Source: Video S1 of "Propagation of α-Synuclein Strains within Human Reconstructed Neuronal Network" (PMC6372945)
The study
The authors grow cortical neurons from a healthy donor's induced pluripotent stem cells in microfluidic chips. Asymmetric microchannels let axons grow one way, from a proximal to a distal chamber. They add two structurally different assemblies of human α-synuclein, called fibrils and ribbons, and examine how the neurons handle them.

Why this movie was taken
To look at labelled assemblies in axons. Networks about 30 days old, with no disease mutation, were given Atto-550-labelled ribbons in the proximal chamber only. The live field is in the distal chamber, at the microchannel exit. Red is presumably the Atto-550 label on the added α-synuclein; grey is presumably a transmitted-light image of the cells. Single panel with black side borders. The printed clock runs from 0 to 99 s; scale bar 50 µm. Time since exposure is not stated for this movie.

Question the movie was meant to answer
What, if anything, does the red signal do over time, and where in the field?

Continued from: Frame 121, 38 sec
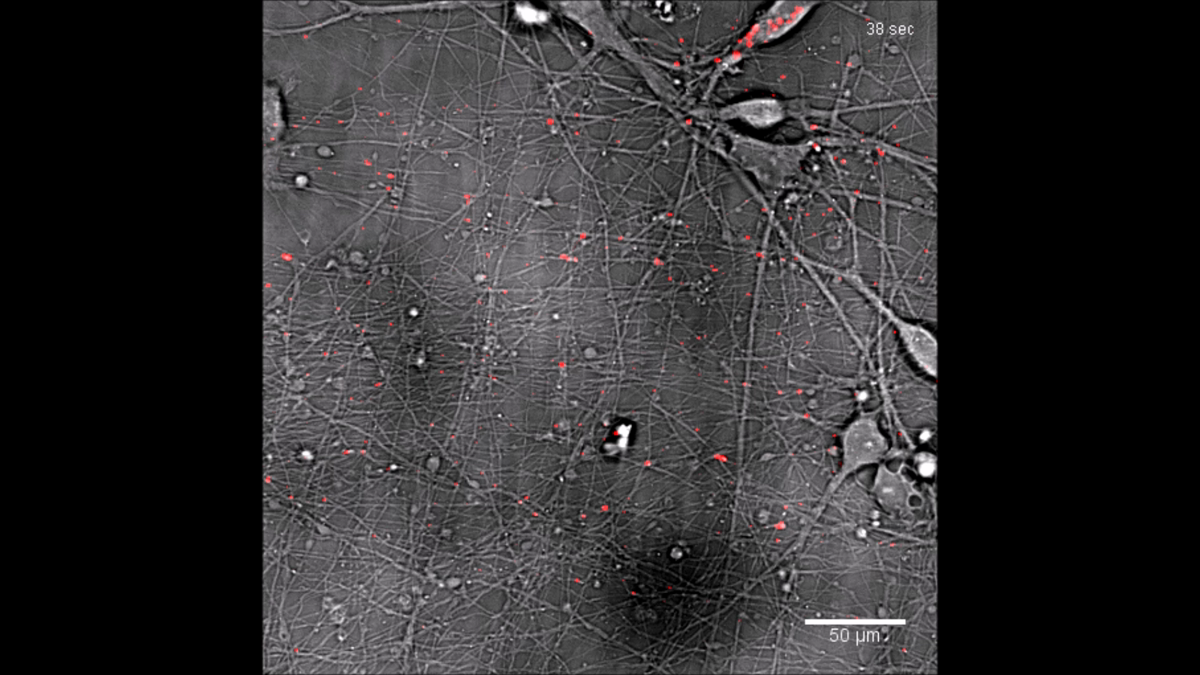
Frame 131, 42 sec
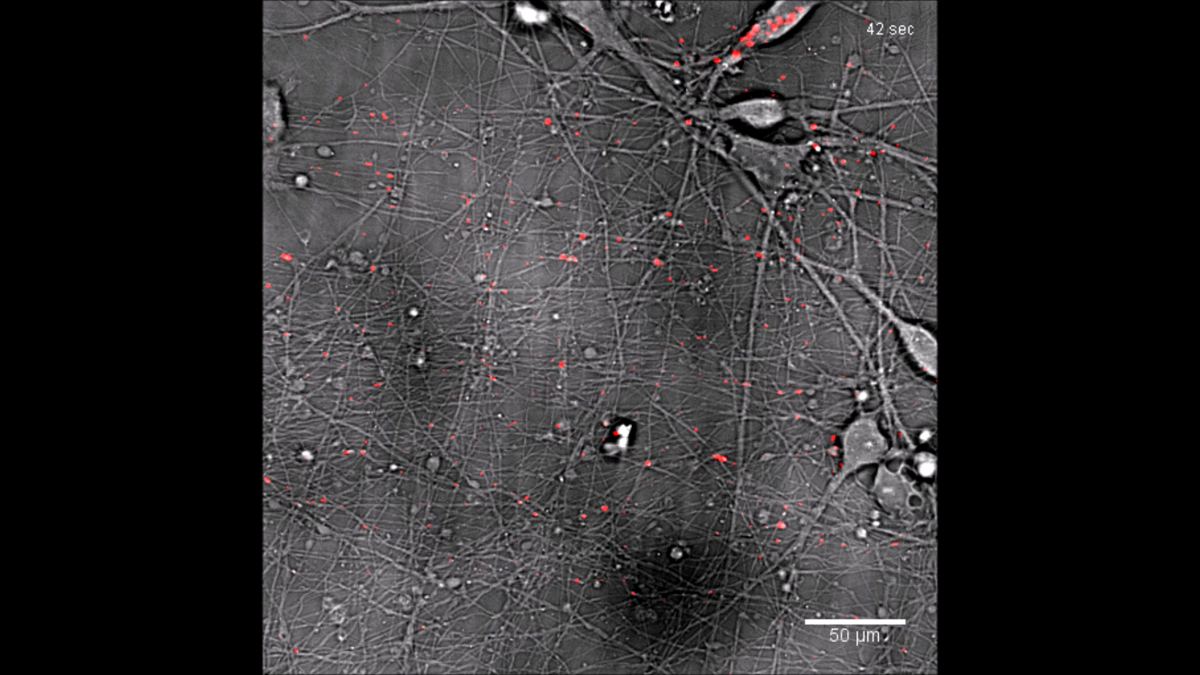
Neighbouring fibres below the paired distal somata carry labelled cargo in opposite directions at different speeds, as expected of independent motors on separate tracks. The small fast punctum keeps running toward the distal-cell side, another 20 µm in just over three seconds at 6-7 µm/s. Some 20 µm away, another creeps off from the distal cells, then speeds up, covering about 8 µm. Their polarity remains unknown.

Both bright runners I called nearly uninterrupted now slow to about 1 µm/s, each gaining only some 4 µm in its former direction. Their steady runs were therefore probably phases rather than a separate kind of transport; a weaker motor team or new tethering could explain it.

Beside the most distal neuron, a bright punctum slips along the soma's edge, slowly and then fast, covering roughly 15 µm to reach others already there. It could be riding an axon across the cell or lie within it, so this is not evidence of transfer. Many mat puncta stay fixed, and the packed cell shows no clear net change.

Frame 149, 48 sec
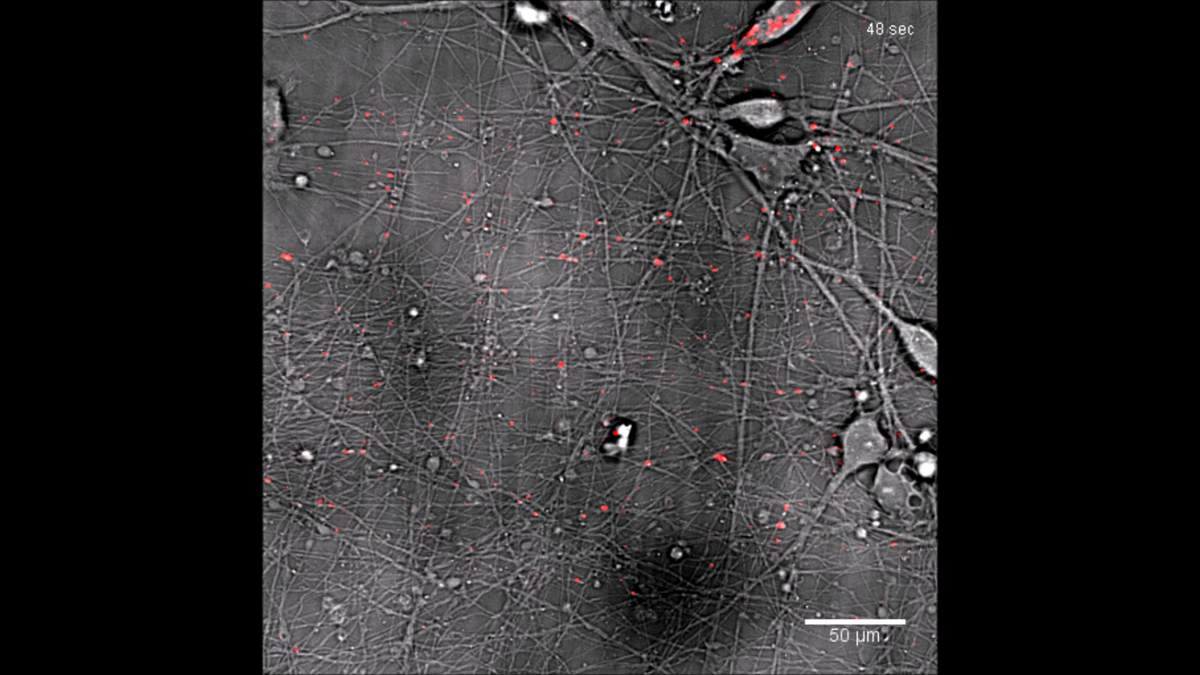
One small labelled punctum shows how long a motor team can stay engaged. Below the paired somata, the fast runner advances at every step for another 45 µm or so, close to 8 µm/s, and passes a parked punctum without stopping. Bright cargo also goes far, so large assemblies or organelles are not necessarily slow. In the mat far from the distal somata, one climbs about 17 µm along a steep fibre, alternately faster and slower, as if its motors meet changing resistance. On a process beside the paired distal somata, another runs a similar distance toward them at roughly 3 µm/s.

The upper-mat punctum that had halted near a crossing neurite now creeps 2-3 µm toward the distal somata. The halt was therefore reversible, which fits a temporary tether or crowding rather than permanent capture, though it does not show that the crossing caused it.

Fibre polarity still prevents assigning kinesin or dynein. Many other bright mat puncta hold position, and the packed cell's puncta rearrange slightly with no clear gain or loss.

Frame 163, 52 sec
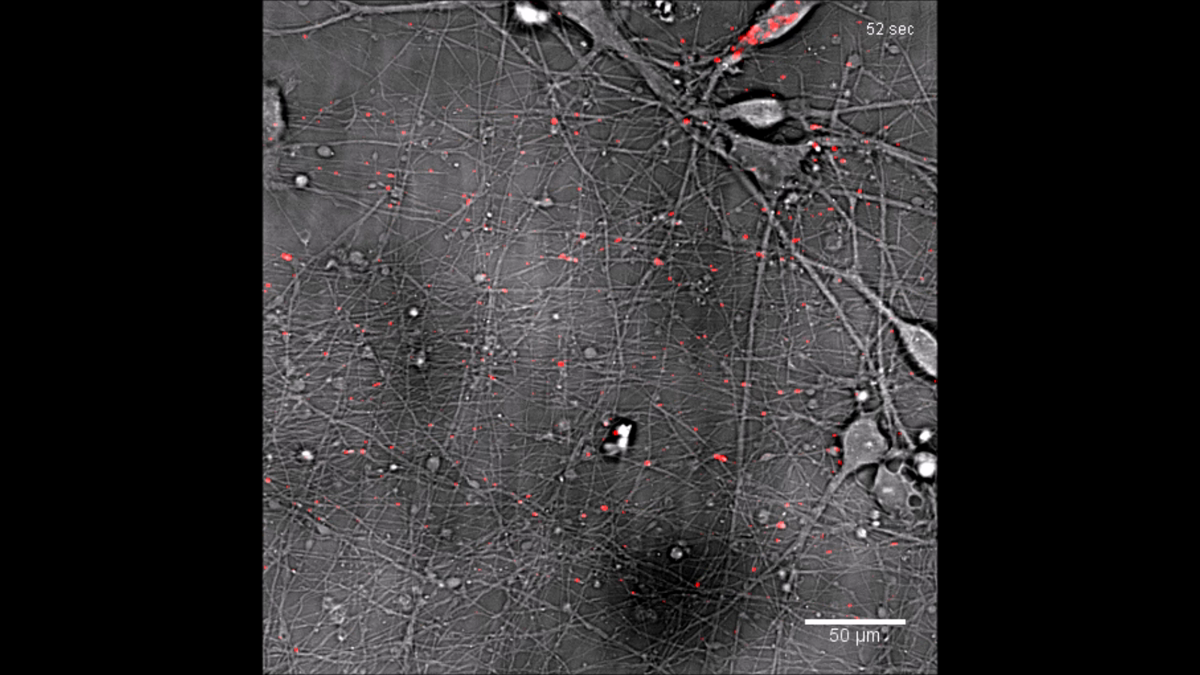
Moving cargo passes parked labelled cargo freely. Beside the process of the most distal neuron, one bright punctum runs by three parked ones at an even pace, covering roughly 35 µm at about 8 µm/s, among the fastest runs here and fast even for microtubule motors. All three parked puncta keep their places, so none of them supplied the runner. They are probably on other axons, or docked without blocking the track.

Deeper in the mat, a bright punctum moves more slowly and steadily, about 12 µm at 3 µm/s, and a third punctum runs some 14 µm on a differently angled fibre. All three head away from the distal somata, but their differing paths and speeds argue against flow.

Most large mat puncta remain fixed, and the packed cell's puncta rearrange slightly without clear gain or loss.

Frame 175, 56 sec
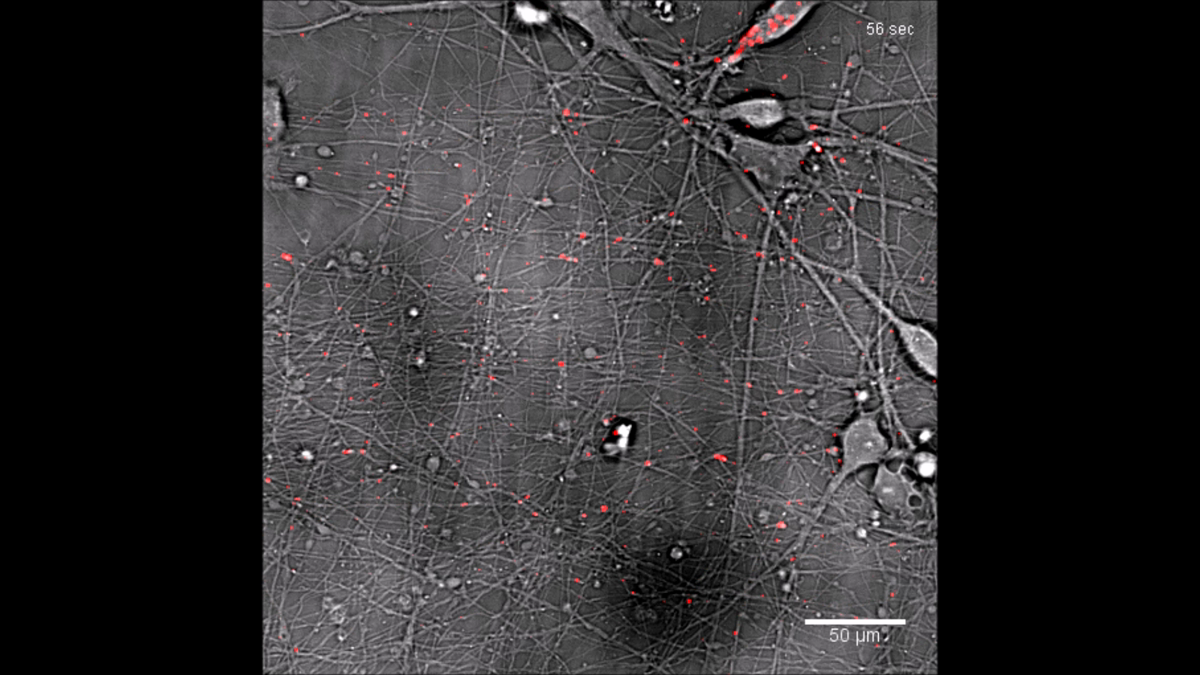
Labelled cargo that had slowed can re-engage. The bright upper-mat punctum, probably the one last seen creeping near the crossing neurite, barely moves for more than a second, then covers about 7 µm toward the distal somata and ends beside a near-stationary neighbour. Its repeated stops and starts in one direction fit a motor team that keeps its polarity through temporary tethering better than repeated switching between kinesin and dynein.

Other fibres carry different traffic at the same time. Near a debris cluster in the mat, one punctum moves away from the somata at a steady 2 µm/s. A smaller one appears to run about 20 µm along the lower edge of the spindle-shaped soma. Beside its larger partner, another shifts roughly 8 µm to join label at bright debris, where passing axons, the cell surface and uptake cannot be told apart.

Many mat puncta stay fixed. The packed cell's puncta regroup internally without clear gain or loss, so any export remains unseen.

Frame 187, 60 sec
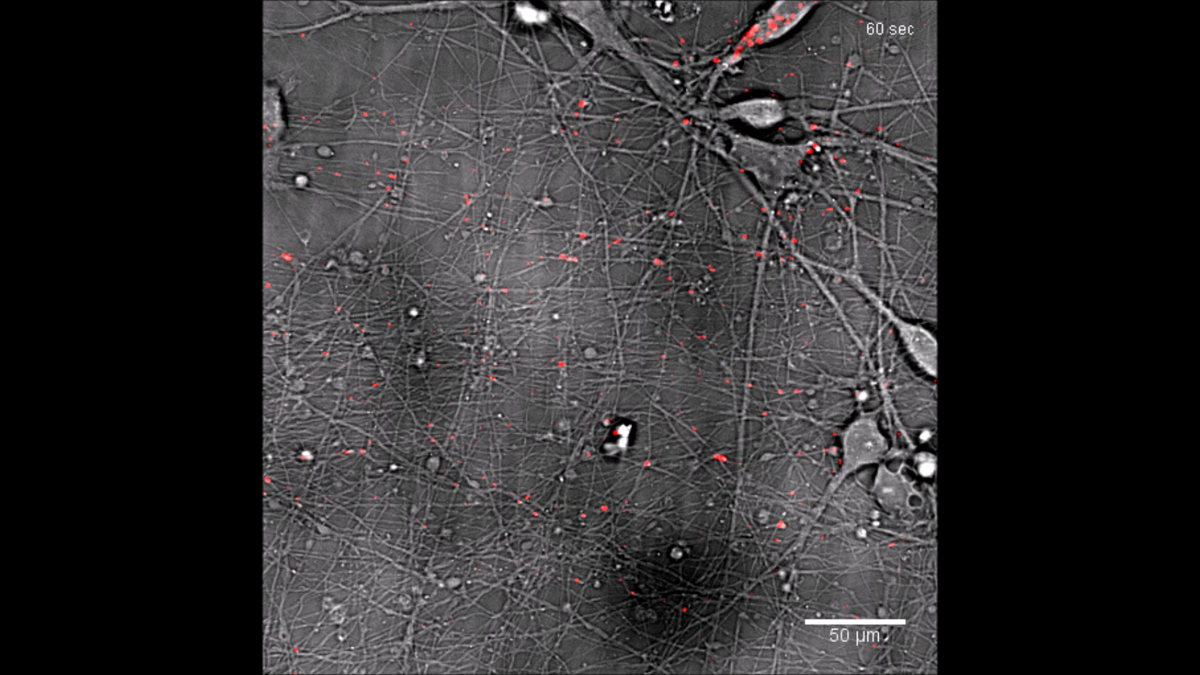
The stop-and-go cargo in the upper mat has settled into a sustained run. It advances at nearly every step, covering about 9 µm toward the distal somata at roughly 2 µm/s and passing the parked neighbour it had drawn level with. The neighbour was therefore no barrier, and probably lies on another axon or leaves the track free. The even pace fits a motor team now working against little tethering.

On an oblique fibre nearby, a smaller punctum also heads broadly to the distal-cell side, but covers about 24 µm in the first two to three seconds, roughly four times faster. Shared flow would not produce such different speeds. Load, tethering or motor type might, and none can be separated here.

By the debris cluster below the paired somata, the punctum moving away from them continues another 8-9 µm at about 2 µm/s. Many bright mat puncta stay fixed, and the packed cell's puncta rearrange without clear gain or loss.

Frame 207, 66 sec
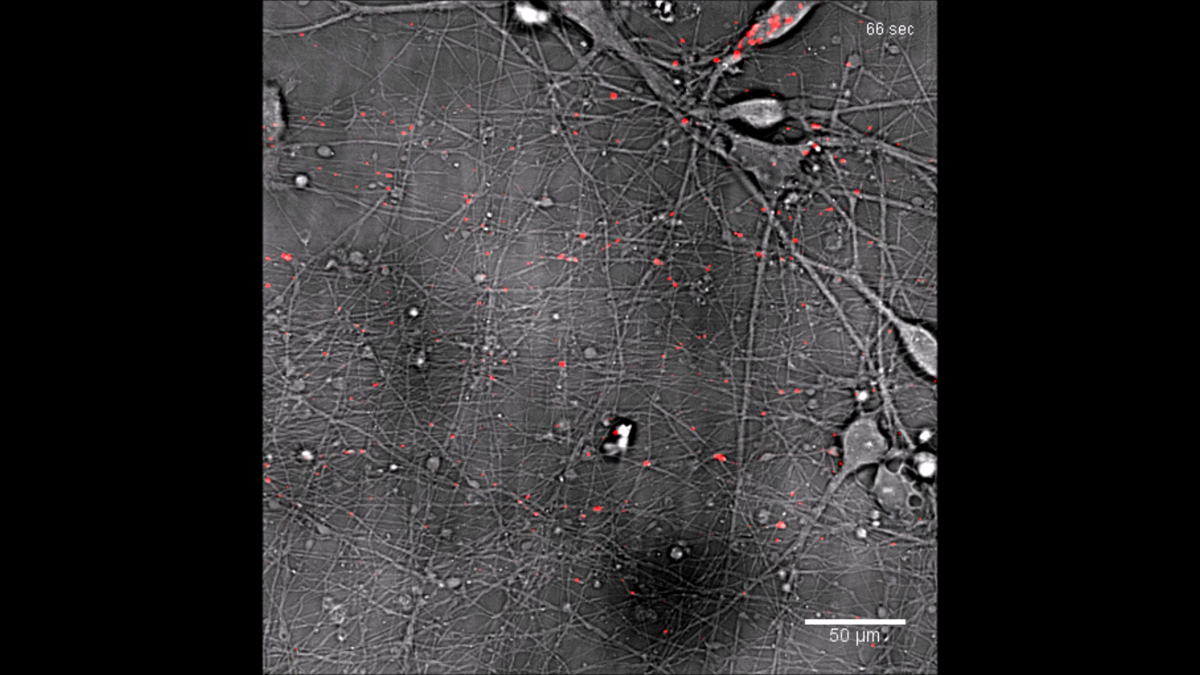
Labelled cargo that looked committed to sustained runs turns out to be stop-and-go after all. The upper-mat punctum slows almost to a creep near 62-64 seconds, then covers about 9 µm in the last two seconds, roughly 17 µm in all toward the distal somata. It keeps its direction through the slowdown. That fits fluctuating tethering or motor engagement better than a switch of motor type, though brief opposition from the other motors is possible.

By the debris cluster, two pieces of cargo meet on what is probably one track. The punctum creeping away from the somata at about 1 µm/s is caught from behind by a smaller, faster one. The two coincide near 65 seconds, and the combined spot then moves at 3-4 µm/s to a parked neighbour. Towing, fusion or simple overtaking would look the same here.

In the lower mat, another punctum rests for about a second, then descends some 15 µm on an oblique fibre in uneven steps, away from the distal somata. A smaller punctum ahead of the upper-mat runner covers over 20 µm in about five seconds toward the thick processes. Many bright puncta stay fixed, and the packed cell's label rearranges without clear gain or loss.

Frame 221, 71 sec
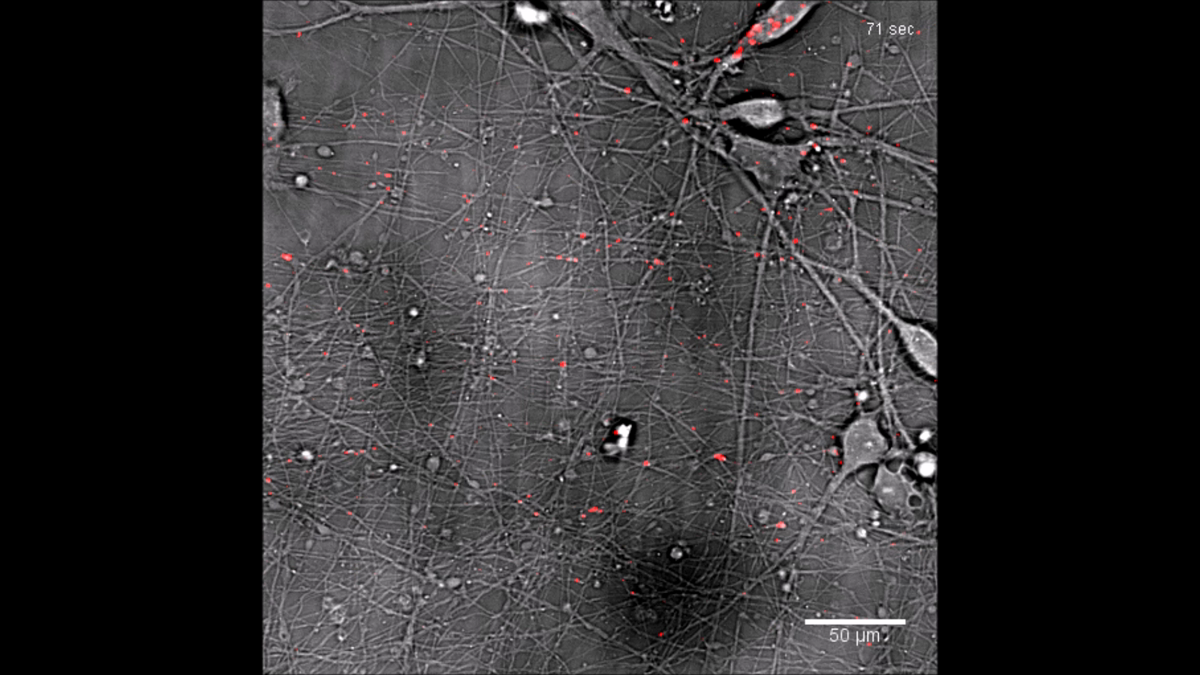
Small labelled cargo passes bright parked cargo with little delay. Where thick processes meet beside the paired somata, the small punctum that came in across the mat overlaps a parked bright one for a second or two. It then emerges on the far side and runs to the lower edge of the spindle-shaped soma, nearly 20 µm on. It was already travelling before they met, so it need not have split from the larger organelle. In the mat below, another draws away from a bright, nearly stationary punctum and runs some 25 µm toward a thick process. Whether that one merely passed on an adjacent track is unresolved.

By the debris cluster, the merged pair moves on past its parked neighbour, still away from the somata, and covers about 15 µm to the edge of another bright spot. There it stretches and resolves again into two, the fainter one leading. They therefore shared a path without fusing irreversibly. The parked neighbour was no lasting barrier. The upper-mat punctum gains another 7-8 µm toward the somata at an uneven pace, again without reversing.

Many bright mat puncta stay fixed; the packed cell shows no clear gain or loss.

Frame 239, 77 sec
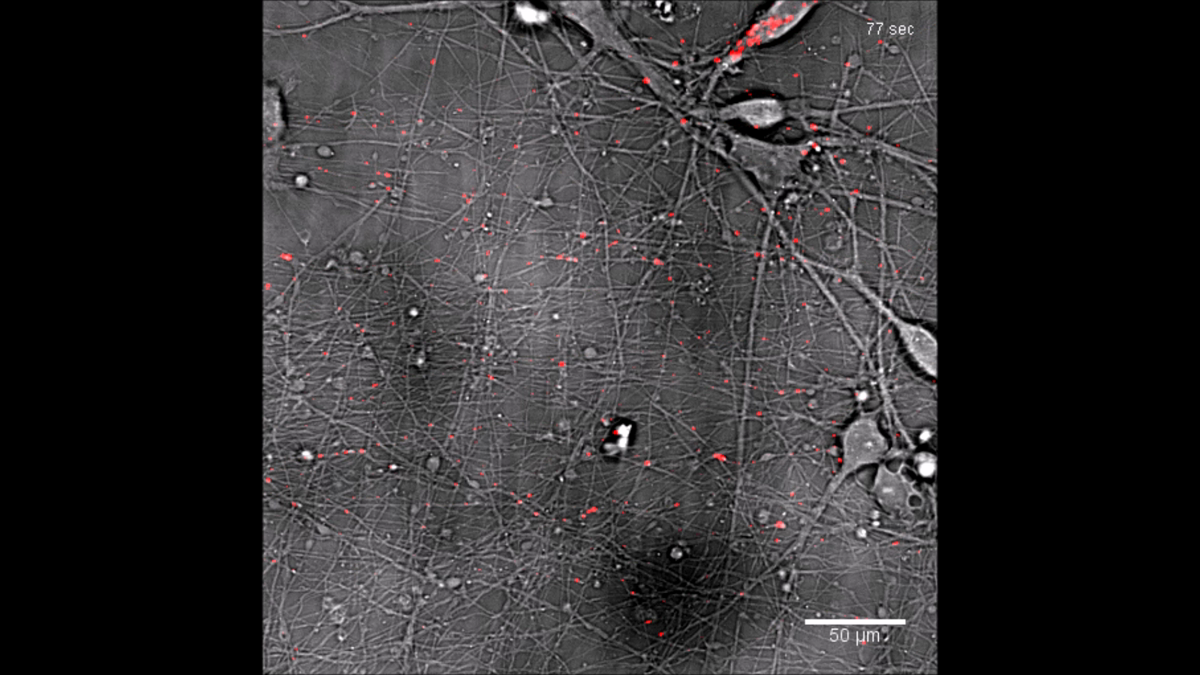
A single labelled punctum can cross much of the mat in one run, showing that motors can stay engaged over long distances. On a nearly straight path far from the distal somata, it advances at every sampled step, covering about 45 µm in six seconds toward the distal-cell side. At roughly 8 µm/s, it is fast even for known microtubule transport, but its persistent direction argues strongly against diffusion.

The upper-mat punctum with repeated pauses moves about 10 µm the same broad way at nearer 2 µm/s, reaching a thick process by the somata without visibly reversing. It may ride an axon over that process, so this is not entry into another cell. A third punctum climbs a steep fibre for about 18 µm.

Many mat puncta remain fixed. The packed cell looks fuller only at the end, when label elsewhere also brightens, so focus or display is likelier than new uptake.

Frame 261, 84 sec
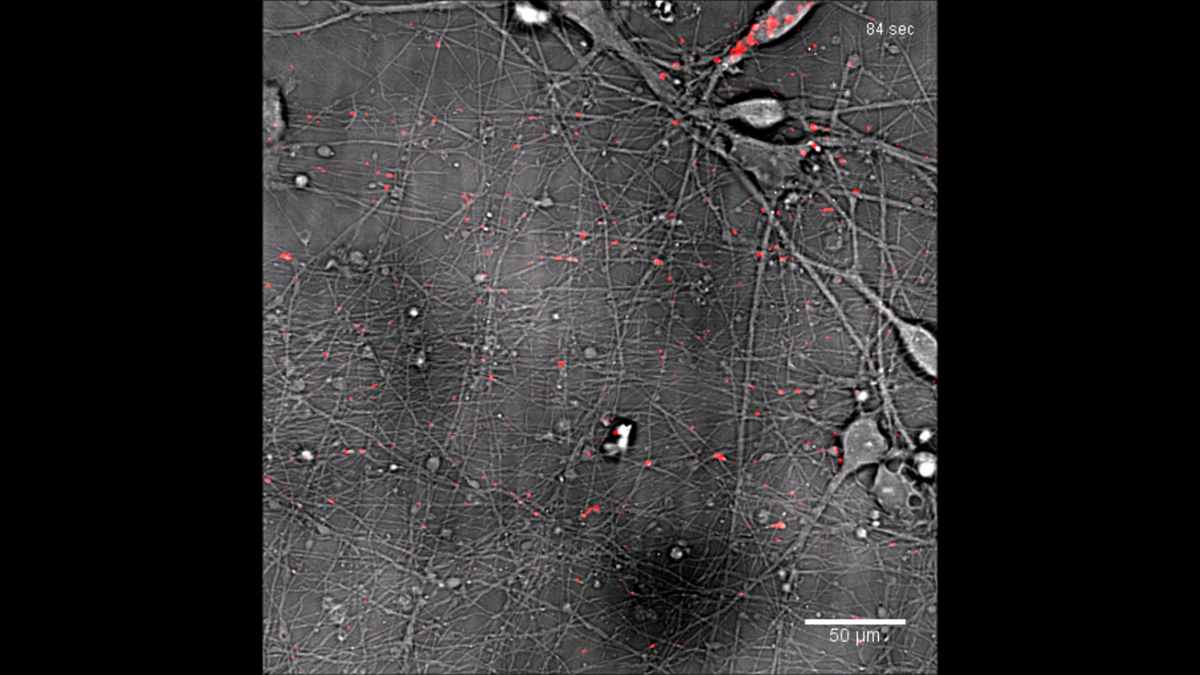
Labelled cargo crosses the processes of distal neurons without being caught in them, so reaching a cell here is not the same as entering it. The upper-mat punctum, which I left at the thick process by the paired somata, moves on by another 8 µm or so and comes out at its far side. It slows from about 2 µm/s to 1 µm/s or less, but never turns. That favours a motor still engaged on an axon passing over the process, although the axon itself is not resolved. Nearby, where processes converge, a bright punctum rests for a second or two, then creeps about 4 µm in nearly the opposite direction, so shared drift is not the cause.

Below the somata, another waits about two seconds, then appears to travel roughly 10 µm toward parked puncta. In the lower mat, one of two close neighbours runs about 14 µm away in three seconds while the other barely moves, again independent motor states. Many mat puncta stay fixed; the packed cell regroups its label without clear loss.

